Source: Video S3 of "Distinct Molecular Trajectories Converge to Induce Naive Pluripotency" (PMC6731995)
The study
The authors take mouse post-implantation epiblast stem cells (EpiSCs), switch on one driver at a time (Esrrb, Klf2 or activated Stat3), and compare how the cells are reprogrammed to naive pluripotent stem cells.

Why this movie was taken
It follows the activated-Stat3 driver (iPStat3). EpiSCs made from Gata6 +/H2BVenus cells carry a GY118F receptor that activates Stat3 when GCSF is added. Reprogramming is in 2iLIF medium (MEK and GSK3 inhibitors plus LIF) with GCSF; GCSF is withdrawn on day 4. Single panel: phase contrast in grey with H2BVenus, a nuclear reporter of Gata6 expression, merged in green. Venus is long-lived, so signal can outlast Gata6 expression. IncuCyte imaging, one frame per 60 min; the printed clock runs from 27:00:00 to 167:00:00 (hours; its zero is not stated, probably the start of induction). Cells were stained afterwards for Tfcp2l1 and Oct4; this staining is not visible in the first or last frame. No scale bar seen.

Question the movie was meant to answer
Is the Gata6 reporter active in any cells during reprogramming, when and where, and what becomes of such cells?

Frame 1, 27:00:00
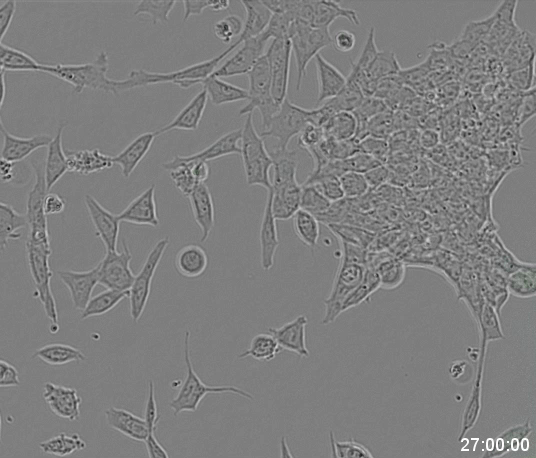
These are EpiSCs, the culture counterpart of post-implantation epiblast: pluripotent, but primed for germ-layer fates and normally sustained by FGF/ERK and Activin signalling. Here MEK inhibition removes the ERK input and GSK3 inhibition stabilises β-catenin. GCSF acts through the GY118F receptor to drive stronger Stat3 activity than LIF alone can. In other EpiSCs carrying this receptor, 48 h of GCSF in these inhibitors raised Tfcp2l1, Klf5 and Gbx2 but not Klf4 (PMC3791366). Gata6 belongs to the primitive endoderm and mesendoderm programmes, so its H2BVenus reporter asks whether cells pass through, or divert into, such a state on the way to naive pluripotency.

At 27 h the population still looks primed and is heterogeneous. Many cells remain in a broad, flat epithelial sheet, while others lie outside it as spindle-shaped or triangular cells with long processes, suggesting weakened cell–cell cohesion. No compact, domed colonies typical of naive cells are evident. A few smooth round cells may be dividing, whereas granular, shrunken ones are probably dying under the medium change.

Gata6 reporter is almost silent: only very faint signal marks a rounded cell at the sheet's edge and a flattened cell nearby, both at the border of the field, where uneven background could produce it. The trace in a granular cluster among the scattered cells could be autofluorescence from dying material. Gata6 activation is therefore absent or just beginning.

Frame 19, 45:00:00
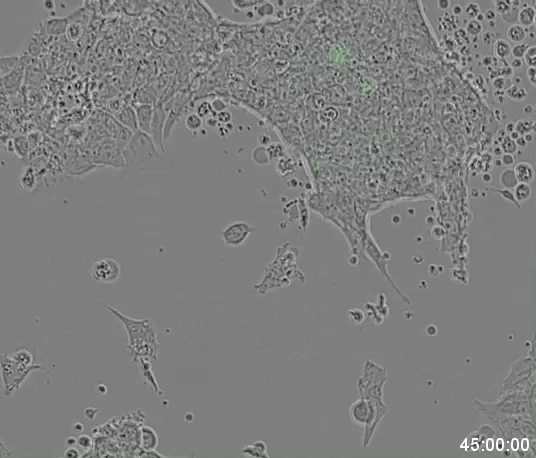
The culture is now being sorted by survival and cohesion. Up to about 36 h many scattered spindle-shaped cells on one side close up into a lattice that joins the sheet as a looser, flat layer, so part of the scattered population is taken in rather than lost. From about 36 h, rounded, fragmenting cells and debris build up around the sheet, and most of the cells still outside it disappear, leaving a few shrunken or granular ones. Withdrawal of ERK signalling probably kills or detaches primed and differentiating cells that have not yet gained a naive, Stat3-supported network; migration could account for some of the loss.

The surviving sheet holds together and tightens. By 44–45 h parts of its ragged margin have become smooth, taut arcs anchored by a few stretched cells, which suggests stronger cohesion and contractile tension at the edge. It is still broad, without naive-type domes.

Gata6 reporter now appears in a few places, chiefly inside the sheet, with a weak patch at its margin. It is first detectable at 44 h, though Venus maturation means transcription probably began earlier. The traces at 27 h did not develop into sustained signal, so they were probably background.

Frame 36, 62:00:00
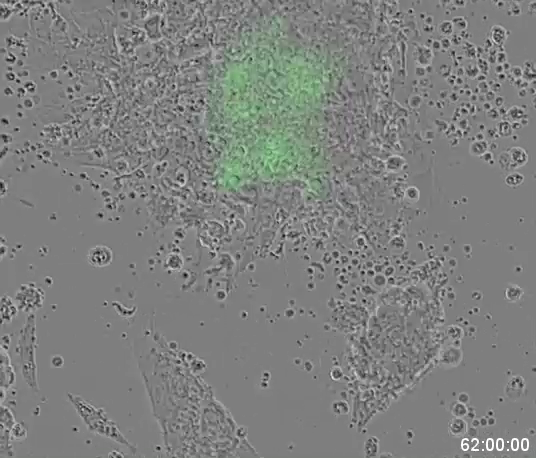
The Gata6 programme spreads from a few cells to a large domain inside the sheet. Reporter foci brighten from 48 to 53 h, further weak areas join them by 56–59 h, and by 62 h most of the sheet's interior is positive. This exceeds what division of the first positive cells could plausibly give in 17 h, so new cells have probably switched Gata6 on. Contraction and piling-up may also concentrate the signal, which is too diffuse to count nuclei; its straight outline is probably video compression.

Meanwhile the sheet draws inward and its margin frays into spread cells and debris, largely without reporter. The taut edge noted at 45 h was therefore transient.

A separate epithelial patch nearby, not joined to the sheet in view, also shows weak signal from 46 h. It rounds into a compact cluster at about 52 h, and its signal shrinks to traces by 59–61 h. Gata6 activation thus began in more than one group but was sustained only in the sheet.

Gata6 alone cannot distinguish an early inner-cell-mass-like state, where it coexists with Nanog, from primitive endoderm or mesendoderm diversion. In blastocysts, ERK inhibition pushes inner cell mass cells away from Gata6 and towards epiblast (PMC5612930), so a large Gata6 domain under MEK inhibition is not simply what the embryo would predict. Survival of the positive interior makes a reprogramming intermediate possible but unproven.

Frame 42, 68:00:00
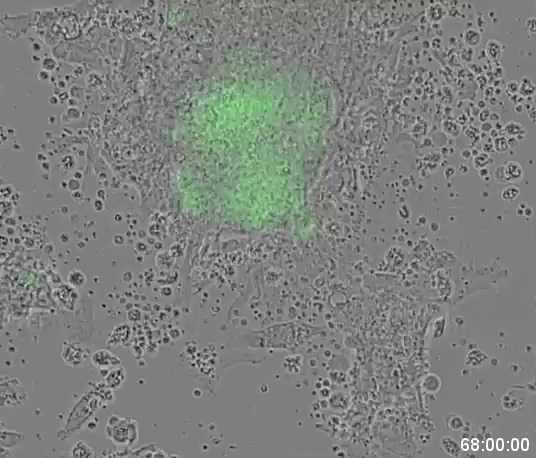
The Gata6-positive cells now consolidate into a distinct tissue compartment and keep accumulating Venus: the signal summed over the whole domain rises by about half from 62 to 68 h. Reporter fills a broader, rounder mass, including a flank that was weak at 63–64 h. Sideways movement could shift bright areas but would not raise the total, so continued Gata6 transcription, with maturation of Venus already made, probably adds signal while the tissue reshapes.

A smooth phase-contrast edge follows the reporter's lower boundary from 63–64 h, and a curved one flanks its side by 67–68 h. The sharp outline is therefore at least partly a real tissue border, not mainly compression as I suggested earlier. Differential adhesion or cortical tension probably separates these cells from their Gata6-low neighbours, which remain loose, spread and surrounded by accumulating debris.

The separate cluster reverses its compaction, flattening and extending processes from 64 h without clear reporter. It may be differentiating rather than becoming naive. Faint signal in a granular cluster near the opposite side appears only at 68 h, so onset there is unconfirmed.

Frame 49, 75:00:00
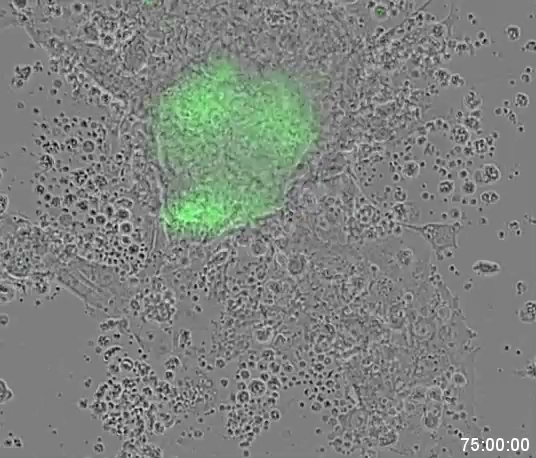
The Gata6-positive cells now pull together into one more cohesive mass while their Venus content keeps climbing. At 69–70 h the reporter still lies in separate lobes, with a small bright cluster apart at the lower flank. By 73 h the gaps have filled and that cluster is continuous with its neighbours. A phase-bright border appears along the flank from 71 h and the base becomes taut, suggesting stronger adhesion, cortical tension and probably doming.

Reporter summed over the mass rises by about 40% from 68 to 75 h, although its footprint grows by less than a tenth. Gata6 has therefore probably stayed active, with more Venus per area as cells also pile up. The small cluster forms a persistent bright focus at the base while the adjoining domain weakens, so signal is redistributed as well; movement, local thickening or stronger Gata6 transcription there could explain it. The compact shape fits an emerging naive-like colony, but also an endoderm-like aggregate.

Outside, reporter-low cells from the flattening cluster spread into a broad, thin layer, diverging further from the mass. The faint signal in the granular cluster opposite fades by about 71 h, so no sustained Gata6 activation developed there.

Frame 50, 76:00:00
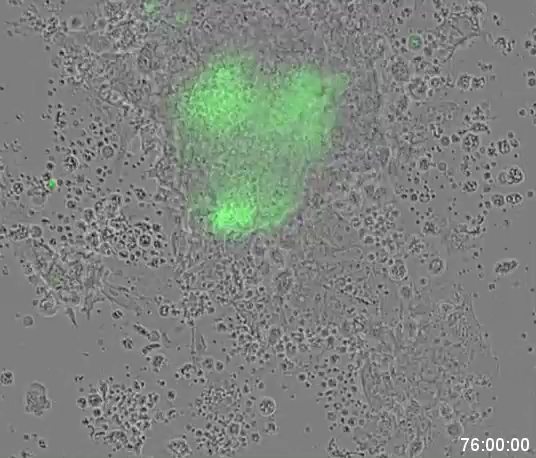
The Gata6-positive mass resolves back into lobes while its total Venus stays slightly above that at 75 h. Judged against attached neighbours, the basal focus moves inward and narrows while brightening, and the base retracts from its outer corner. Reporter weakens across the middle and a notch reopens between the two upper lobes. With no fall in the total, and within one hour, tissue movement, local thickening or a focal shift is likelier than Gata6 being switched off.

The taut phase-bright border at the base and flank is no longer clear, but the whole scene is less sharply focused than at 75 h. The lost edge therefore does not show that these cells released tension. The sideways jump of the field and the rearranged loose debris are like those in many other hours and give no sign of a medium change.

Outside, some spread cells appear to draw in, leaving spiky processes that suggest lost adhesion. The small bright spot among debris is probably autofluorescence or a dying cell, not new Gata6 activation.

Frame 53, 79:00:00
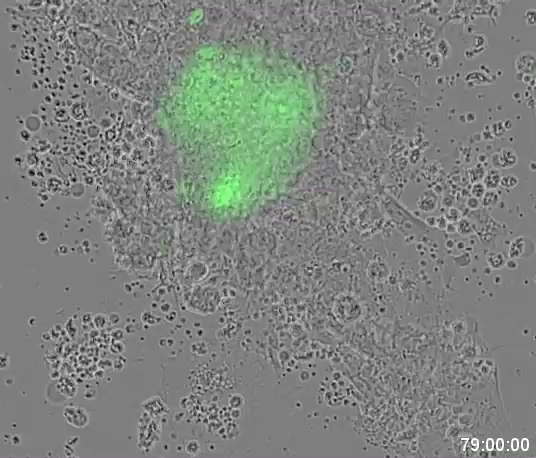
The Gata6-positive mass rounds up again, merging its lobes into one body. The notch between the upper lobes begins to fill at 77 h. A dimmer middle persists at 78 h, but by 79 h reporter is nearly continuous across the upper mass and the pointed upper corner has drawn in to a smooth curve. This fits rising cohesion and cortical tension, with cells probably piling up, because the footprint shrinks only slightly. Total Venus is only a few per cent higher than at 76 h, so rearrangement explains most of the change and accumulation is slowing. The basal focus stays distinct and becomes narrower, so its cells have not dispersed.

A phase-bright flank border is visible again as focus returns at 77 h, so the mass probably kept its cohesion through the hour before.

Reporter-low cells beside the base also retract toward the mass, while the thin layer farther away stays spread. The bright spot among debris disappears by 79 h, supporting dying material. A compact reporter-positive body brightens just above the mass, but whether it is a living Gata6-expressing cell is unclear.

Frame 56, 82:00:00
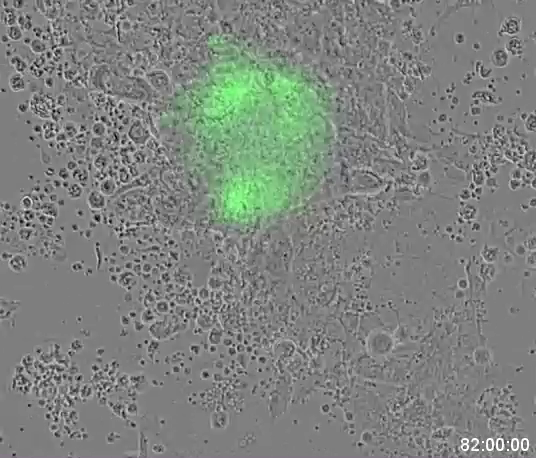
The Gata6-positive mass stays one cohesive tissue, but its reporter resolves into bright upper and basal domains with a dimmer middle. Both upper lobes brighten by 81 h. The basal focus, narrow at 79 h, broadens along the flank by 82 h, so more cells there have strong Venus. Renewed Gata6 transcription, cells converging or piling up could each explain this. The dim centre need not mean Gata6 loss, since stable Venus would not clear so quickly. The near-uniform signal at 79 h was therefore a passing arrangement rather than a lasting merger of the lobes.

The footprint hardly changes, yet a smooth curved border lines the flank at 82 h, consistent with cortical tension and doming. The separate positive body is gone by 80 h, while a positive knob projects from the upper corner; joining and detachment cannot be distinguished.

Reporter-low tissue beside and below the base increasingly breaks into rounded bodies, probably dying or detaching cells, and the thin layer becomes sparser. Survival of the positive mass is thus more conspicuous, though its identity remains unresolved.

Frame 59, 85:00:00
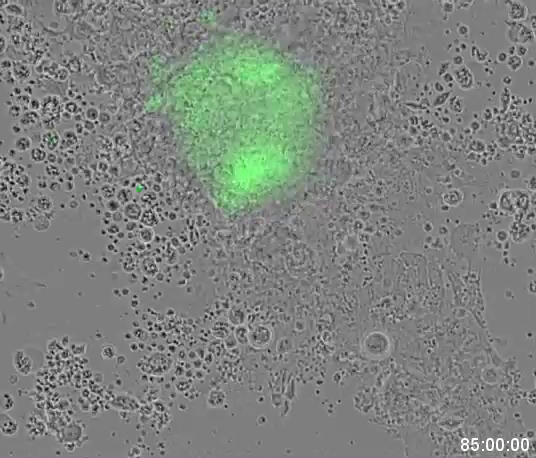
The Gata6-positive mass keeps remodelling inside a nearly constant footprint, and some reporter-positive cells come to lie apart from it. The strong upper focus weakens after 83 h while the middle becomes more even. The basal focus rounds up by 84 h, then sits farther from the basal tip and stretches obliquely by 85 h. Such hourly shifts fit cells moving or piling up in a thick aggregate better than Gata6 switching on and off, given stable Venus. A phase-bright rim tightens around the base at 84 h but is indistinct at 85 h, so tension there is transient or the edge left focus.

The knob noted at 82 h is separate by 84 h, which favours detachment. Small positive bodies also appear beside the adjacent flank and brighten by 85 h; they could be shed or migrating cells, or neighbours newly expressing Gata6. The bright point among rounded debris appears only at 85 h and is probably not living cells.

Reporter-low stretched cells beside the flank are no longer recognisable, probably having retracted or detached, though the thin outer layer partly persists.

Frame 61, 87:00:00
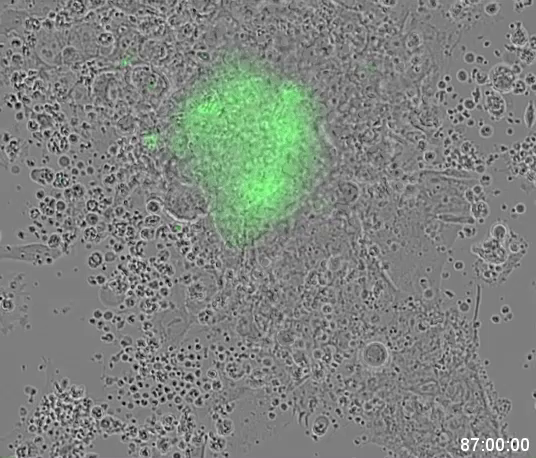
The Gata6-positive mass turns from a rounded body into a lopsided, tapering one, with reporter concentrating along the flank away from the debris. At 86 h the upper focus lies on that flank and a phase-bright rim tightens around the base. By 87 h strong Venus links the upper and basal foci, while the opposite lower flank draws in and the basal tip extends outward relative to an attached round cell. Cells flowing or piling up toward one side would explain this better than rapid Gata6 switching, though continued transcription could add signal.

A smooth-edged, reporter-low dome appears against the indented flank at 87 h. It may be a compact Gata6-low group or a fluid-filled bleb of tissue; its identity is unclear.

One small positive body persists beside the mass, but the others do not expand, so spread of Gata6 into neighbours is unsupported. The bright debris point is gone at 86 h, consistent with dying material. Elongated reporter-low cells become evident farther out, so some outer cells remain attached amid the losses.

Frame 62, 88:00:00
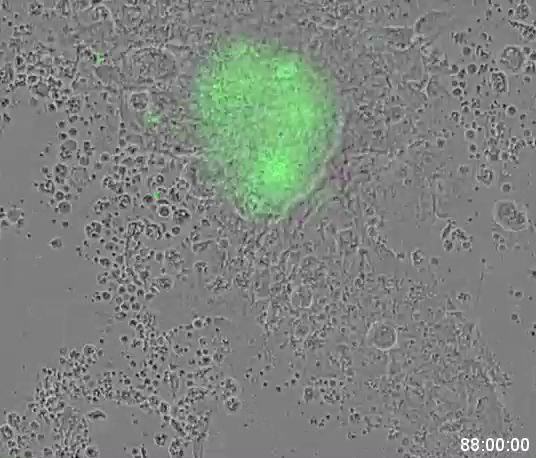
The Gata6-positive mass rounds up again, turning within an hour from a tapering body into a compact, smooth-edged oval. The basal tip draws inward and the flank facing the debris pulls in, while a phase-bright rim lines the base and opposite flank. Cortical tension probably drives this. The basal focus persists and reporter elsewhere evens out while the total is nearly unchanged, fitting cell rearrangement or altered focus rather than Gata6 loss. The taper I described at 87 h was therefore transient.

This scene is much less sharply focused than at 87 h. The fainter dome edge beside the flank, the apparently thinner debris and the elongated outer cells that can no longer be picked out may therefore all be optical; none of them establishes that a bleb collapsed or that cells detached. The field shifts here as it does in many other hours, so nothing marks this as the day-4 GCSF withdrawal, and stable Venus would not reveal an immediate response.

One small positive body stays beside the mass, whereas other bright specks move among the debris, suggesting loose material.

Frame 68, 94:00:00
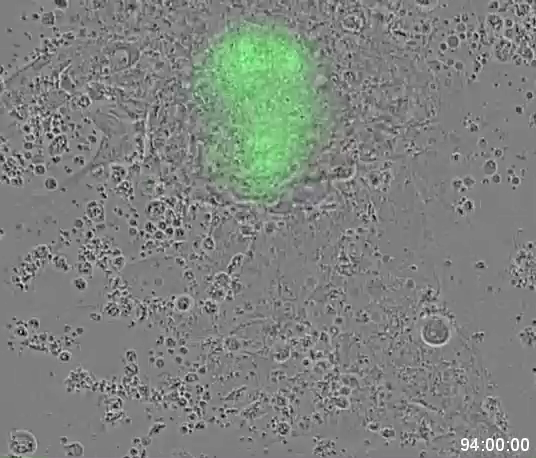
The Gata6-positive cells draw into a narrower, elongated core, and their total Venus begins to fall after holding nearly level from about 82 to 88 h; at 93–95 h it is roughly a tenth lower than at 88 h. Weakening Gata6 transcription with dilution of stable Venus could explain so slow a decline, though changing thickness or focus may contribute.

From 91 h strong Venus retreats from the debris-facing flank, which becomes a reporter-low fringe, and by 94 h the phase edge at the base and lower flank lies outside the brightest signal. Positive cells probably converge or pile up inward. Fringe cells could also be reporter-low neighbours, or have stopped Gata6 transcription and be diluting Venus. The rounded basal focus merges into this core from about 91 h, so it was not a fixed group.

Smooth-edged domes swell beside the base at 89–90 h, one of them at the flank where a dome stood at 87 h, then disappear by 92 h. This favours labile blebs or fluid-filled tissue over stable colonies.

Flat, reporter-low cells become clear amid the debris, so outer-cell loss is incomplete. The separate positive body fades by 94 h without founding a domain. The large round cell becomes sharply phase-bright and moves farther from the mass, making it a poor landmark.

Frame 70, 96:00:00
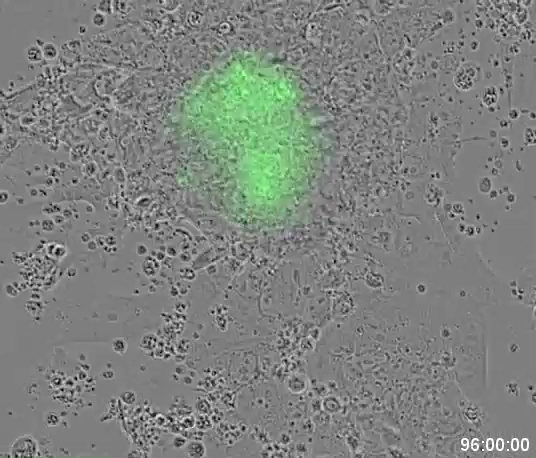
The Gata6-positive mass reorganises from a narrow core into a broad upper domain joined to a dense basal focus. By 95 h its upper part widens toward the debris-facing flank under a taut phase-bright rim, which has faded by 96 h, while strong Venus retreats from the lower part of that flank. The basal focus becomes distinct again, so its merger at 94 h was temporary. Cell flow and piling-up probably explain this better than rapid Gata6 switching. A small positive patch persists within the reporter-low lower fringe, which is therefore mixed; these could be cells left behind or newly expressing Gata6.

The large round cell is gone from its place by 95 h, probably detached. If the clock began at induction, the day-4 GCSF withdrawal falls at about this time, but the field shift and moving debris are no different from those of other hours, so the scene cannot confirm it. Total Venus had already slipped from its plateau, so that first decline would precede the withdrawal.

Spread, reporter-low cells with thin edges persist around the mass, so an attached outer population survives.

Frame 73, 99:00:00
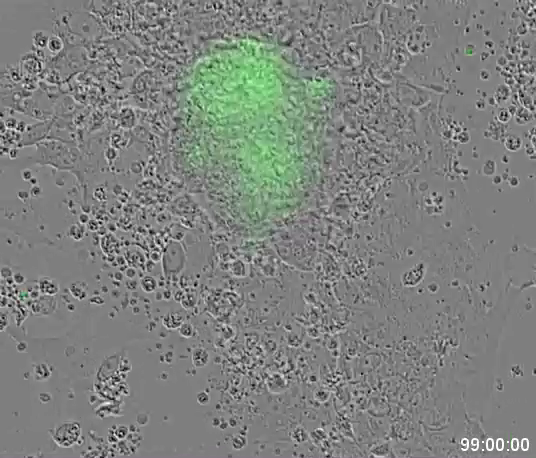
The Gata6-positive mass lengthens and its dense basal focus disperses, while the upper domain rounds into a dome. The basal focus stays strong through 98 h, then by 99 h becomes a weaker, more even column with a faint tail beyond the base. One hour is too short for stable Venus to clear, so basal cells have probably spread or thinned out; the sharper phase texture suggests a focal shift could contribute. A phase-bright arc caps the upper domain at 99 h, consistent with cortical tension.

A positive knob emerges on the flank away from the debris at 98 h and is nearly separate by 99 h, probably budding or shedding cells, though new Gata6 expression is possible. The positive patch in the lower fringe persists, supporting a mixed fringe.

Beneath the mass, a spindle-shaped, reporter-low cell broadens into an oval, so surviving outer cells remain active. Isolated bright points among debris are probably dying material. If GCSF was withdrawn near 96 h, the mass has not collapsed without it so far.

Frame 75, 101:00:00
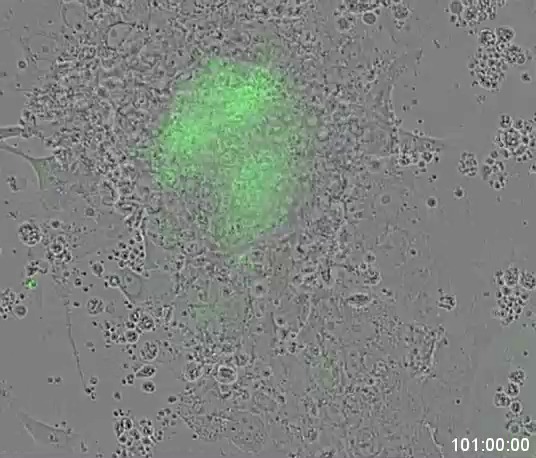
The Gata6-positive mass broadens, then its reporter divides into an oblique upper band and a basal domain across a dimmer middle. At 100 h a smooth, phase-bright edge bounds the lower flank and encloses the reporter-low fringe, suggesting that Gata6-low cells belong to the same cohesive tissue. This edge fades by 101 h, so tension there relaxes or the border leaves focus. Stable Venus makes cell flow and thinning likelier than rapid Gata6 loss.

The knob on the opposite flank is continuous with the upper domain at 100 h and no longer separate at 101 h, so the shedding I favoured at 99 h is not supported.

Debris shifts and clumps, making flat outer cells clearer, including a triangular one with long processes. Faint signal appears beneath the mass and over this cell at 101 h. It could be weak Gata6 activation in outer cells, but background haze elsewhere makes that uncertain.

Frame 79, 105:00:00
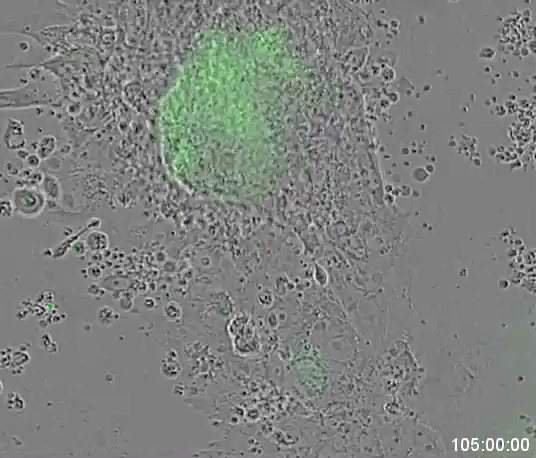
The Gata6-positive mass gathers its two reporter domains into a shorter, rounder dome while losing about a third of its Venus signal. The total over the mass falls steeply from 101 to 105 h, far faster than in the hours before, although the footprint shrinks by less than a fifth. Reduced Gata6 transcription with Venus dilution may underlie the trend, but four hours is short for stable Venus, so cell loss, thinning or changed focus probably adds to it. A falling Gata6 programme in a still-cohesive tissue would fit passage through a transient state, but other fates are equally possible.

The gap between the domains is open at 102 h but largely filled by 103 h, so converging tissue is likely. A phase-bright rim spreads along the base and lower flank, and by 105 h it is continuous and directly borders positive tissue, while the basal tail has retracted. This fits cortical tension and compaction towards a domed colony, but does not establish naive identity. A bright focus persists inside the rim, whereas the base and opposite flank dim after 103 h.

Among flat cells well below the mass, a faint patch present at 101 h persists and becomes a small rounded domain. Weak Gata6 activation outside the mass is therefore likelier than I allowed. The reporter-low layer beside the mass also keeps a taut, stretched edge, so it remains attached.

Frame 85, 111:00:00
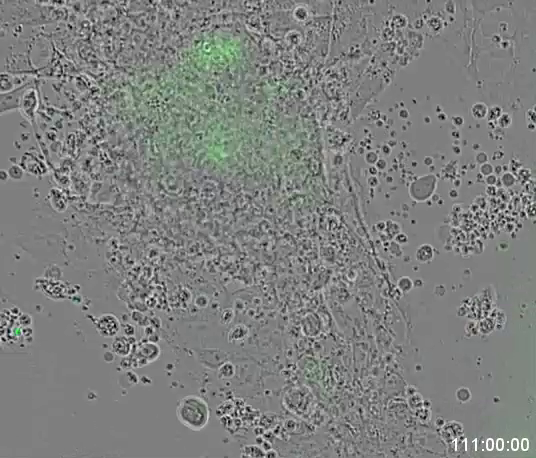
The Gata6-positive mass loosens from a compact dome into a broader, thinner tissue, and its reporter fades further. The total falls little until 108 h, then by nearly half by 111 h. The flank rim is lost by 106 h, leaving only a weak basal arc at 107–109 h, so the taut boundary of 105 h was transient. Reporter reaches outward on both sides by 110 h, then dims over most of the mass by 111 h, leaving an upper cluster and a small central focus. Relaxed tension and flattening would spread positive nuclei and lower the signal per area, and very thin signal may drop below detection. Reduced Gata6 transcription with Venus dilution or cell loss may add to this, but the late drop is fast for stable Venus alone.

The lower-flank focus shrinks to a bright spot by 109 h, weakens at 110 h and is gone by 111 h, perhaps through extrusion or death.

The patch far below brightens until 107 h, then becomes faint and broken, so weak Gata6 activation there does not expand. Reporter-low tissue now surrounds the mass as a dense, attached layer with long, taut edges; whether it includes former Gata6-positive cells is unclear.

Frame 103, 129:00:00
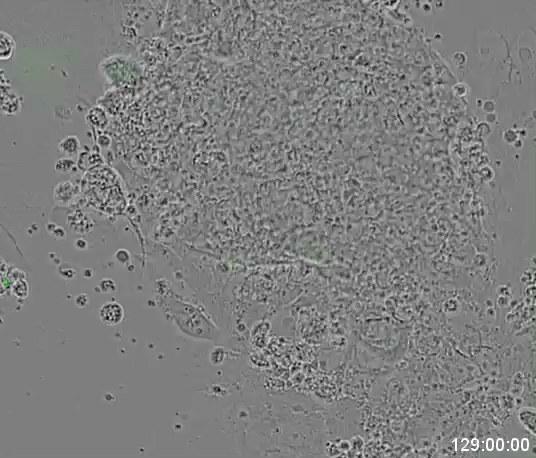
The Gata6-positive compartment dissolves into a larger, continuous sheet, and the population becomes mostly Gata6-low. Reporter breaks into separate foci at 114 h, is patchy and dimmer by 117–118 h, and shrinks to small patches from 119 h; the largest is still clear at 121–123 h and faint by 124 h. Signal this weak flickers from hour to hour near the limit of detection, so single-hour gains and losses should not be read as Gata6 switching. An upper cluster lies at the field's edge, so some positive cells may have moved out of view. The sustained fading supports reduced Gata6 transcription more than the flattening I stressed at 111 h. Venus is probably lost through dilution by division and turnover, although 18 h allows few divisions; thinning below detection, death or displacement of positive cells probably contribute.

Meanwhile the sheet broadens and its interior stays dense, consistent with proliferation and spreading. Its taut outer flank, visible through 123 h, gives way to rounded cells and debris by 126 h.

Positive cells do not vanish entirely. A small patch beside the lower margin is visible in nearly every hour from 121 h to 129 h, and an elongated positive strip farther below, beside a phase-bright edge, lasts until about 123 h. Gata6 activation therefore looks mostly transient here, but neither reversion to a Gata6-low state nor naive identity is proven for individual cells.

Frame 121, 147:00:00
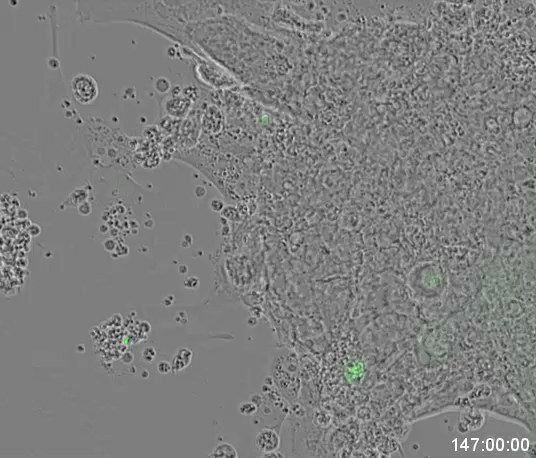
The population stays a dense, mostly Gata6-low sheet, but a small Gata6-positive group persists at its lower margin. The weak patch seen there at 129 h remains along the taut margin through 132 h with a fainter one beside it. Both brighten at 133 h, and by 134 h the stronger forms a compact focus beside a granular cluster that lasts through 147 h without spreading. This continuity makes retained or continued Gata6 expression, with cells drawing together, likelier than a fresh onset. The granular surroundings also fit dying cells retaining stable Venus; the similar bright point in detached debris persists too and is probably dead material. A large, granular rounded body at the opposite margin is also positive until it nears the field's edge at about 134 h, probably dying cells.

Faint reporter marks two smooth-edged, rounded structures inside the sheet from 139 h; one is clearer at 142–145 h, and both show at 147 h. A similar structure without clear reporter already lies near the lower edge by 131–133 h. These may be small cysts or domes, some with Gata6-expressing, endoderm-like cells.

The sheet's lower margin draws into taut arcs from 141 h, suggesting cohesive, contractile cells. Broad flat cells border it, entering view partly through a field shift by 147 h. Distinct naive-type domed colonies remain unclear, so most cells' identity is unresolved.

